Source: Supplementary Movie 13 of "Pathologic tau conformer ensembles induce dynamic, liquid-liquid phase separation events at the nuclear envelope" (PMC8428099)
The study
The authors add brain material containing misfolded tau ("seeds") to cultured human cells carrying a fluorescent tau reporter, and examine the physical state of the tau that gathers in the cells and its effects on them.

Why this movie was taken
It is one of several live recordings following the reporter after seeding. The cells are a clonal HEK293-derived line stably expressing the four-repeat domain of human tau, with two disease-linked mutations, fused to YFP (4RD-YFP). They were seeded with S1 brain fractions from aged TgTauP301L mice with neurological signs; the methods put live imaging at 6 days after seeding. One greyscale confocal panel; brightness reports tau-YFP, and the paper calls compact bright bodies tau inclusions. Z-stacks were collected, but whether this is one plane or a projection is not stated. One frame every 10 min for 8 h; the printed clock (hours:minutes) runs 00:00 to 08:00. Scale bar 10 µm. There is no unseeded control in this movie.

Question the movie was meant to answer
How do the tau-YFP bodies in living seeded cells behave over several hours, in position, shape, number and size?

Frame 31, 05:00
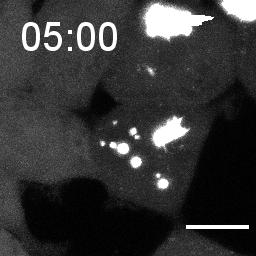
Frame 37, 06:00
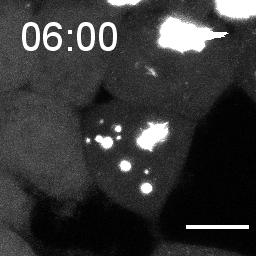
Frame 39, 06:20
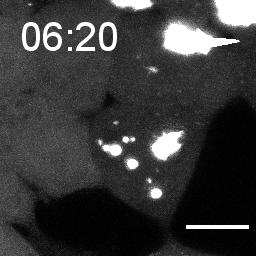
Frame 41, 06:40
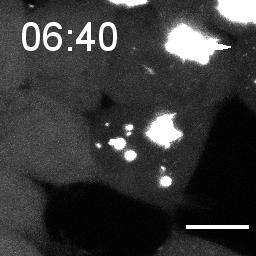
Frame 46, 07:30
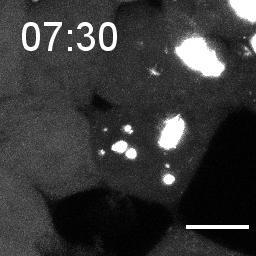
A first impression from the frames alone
Round tau bodies seem to merge after a long lag: the waist persists for over 90 minutes, then fills. Frames: the second pair touches by 04:40, is still two-lobed and about 3 µm long at 06:00, keeps a waist at 06:20, then shortens into one nearly round body of about 2.2 by 2.0 µm by 08:00. The first pair also keeps a cleft for most of the first 90 minutes and loses it near 01:50. Established knowledge: when simple viscous drops merge, the neck opens fastest at first and the shape then relaxes. Inference: a long stall followed by filling suggests a barrier at the contact, such as a stiff or gelled skin, a fibrillar shell or a membrane, that must give way first. A single high viscosity would not explain the stall. Saturation and unknown depth limit the measurement.

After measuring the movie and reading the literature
Tau droplet lingers beside another before merging
In one living cell, one small tau droplet sat against a larger one for about 100 minutes and then sank into it within about 40 minutes, but whether the two were truly touching during the wait could not be tested.

One of the two pairs in this movie behaves as described, in one cell. A small round tau body sits beside a larger one with centres 1.49 ± 0.09 µm apart from 04:40 to 06:20, then sinks in over about 40 minutes, settling at 0.78 ± 0.07 µm. A delayed fall fits better than immediate relaxation or a straight line, including after dropping doubtful frames, and random tilting rarely imitates it. At the highest threshold the fits fail and favour nothing.

The tests that would settle the cause cannot be run here: depth is unknown, the bodies are clipped, and there is no bleaching or marker for a coat, chromatin or membrane. 'Contact' is therefore unproven. Rendered spheres that only touch, or under strong clipping stand slightly apart, look joined. What looks like the same small body had overlapped the large one and come away several times before 04:40. The earlier pair is no second example: its apparent length swings between 2.3 and 3.3 µm, as tumbling or depth shifts would produce.

Three other movies were opened; none shows held contact, plateau and merger cleanly. Movie 10 gives one fusion at 30-second steps, in another line. Two bodies sit side by side for about 13 minutes with a narrowing gap; the bridge fills in about one minute; the joined body shortens from 3.3 to 2.3 µm over 15 minutes. That is neck first, rounding later, and speaks against a neck that opens and stalls, in that one event. In Movie 11 one pair stays close for about two hours and then moves apart, still two. But a darker line persists between them in most sampled close frames, and the closest frames imply overlap in depth, so this is closeness without merger, not proven failed fusion.

My reading, at about 50%, is that the persistent waist is mostly two unjoined bodies, with a delay before fusion begins; depth offset alone is the main rival, about one in three. A hard skin or membrane is untested and has no positive evidence; the paper infers thioflavin-positive cores, in ES1 cells.

The paper prints this cell as droplet fusion and plots area, without waiting times in the passages and figures I saw. The nearest opened study finds that human nucleoli round up over hours, with a neck visible only for minutes. What is left as new is one long side-by-side stage in seeded tau: a thin new case of a known kind.

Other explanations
1. Projection/depth offset: bodies only overlap in view, meet late and then fuse. About 0.33. For: lobes come and go at frames 16-28 and in pair A; Movie 11 overlaps by less than the radius sum; clipping hides gaps. Against: spacing steady at 1.49 ± 0.09 µm for 11 frames. 
2. Single high viscosity, or viscous nucleoplasm, with no delay. About 0.1. For: nucleoli take hours to round up (PMC6879204). Against: flat spacing first; simulated immediate relaxation with tilt rarely matches. 
3. Stiff skin, fibrillar shell or membrane that must give way (first reader). About 0.05. No marker tests it. The source reports ThS-negative small speckles and infers ThS-positive cores (overview), in ES1 cells. 
4. Rigid unfused pair turning end-on. About 0.02; 0-5.7% in simulation. 
Saturation accounts for the waist width and early 'contact', not for the late fall in spacing.

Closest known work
Nearest opened: PMC6879204 (passages). Human nucleoli coalesce over hours; the neck is discernible only for minutes and grows as t^1/2; nucleoplasm viscosity sets the pace. Same: slow rounding of nuclear bodies. Differs: nucleoli, not seeded tau. Left as new: one pair with a roughly 100 min side-by-side stage before merger. 
PMC8428099 (source, opened): same cells and fusion, no wait. 
PMC12934672 (opened, passages): nuclear tau forms in nuclear speckles; cites prior work with tau and SRRM2 in the centre and MSUT2/poly(A)+ RNA around; fusion kinetics not found in passages read. 
Abstract openings only: PMC8613291 (chromatin retards nucleolar coalescence, model), PMC8988007 (telomeres kept from coalescing by tethering), PMC7360371 and PMC11788481 (kinetically arrested sticker-spacer droplets), PMC8811844 (arrested FUS coalescence).

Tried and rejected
Neck width as readout: clipping joins unfused spheres. Pair A as second lag event: tilt or depth dominates. Threshold 210 fits: unstable, no model favoured. Tilt with immediate exponential or linear fall: rarely matches. My first claim that the Movie 11 pair touched for 130 min and failed to fuse: withdrawn after the midpoint test. Movie 11 tracking before frame 51: identity jumps. Time constant for Movie 10 rounding: unconstrained. Movie 14: too crowded.

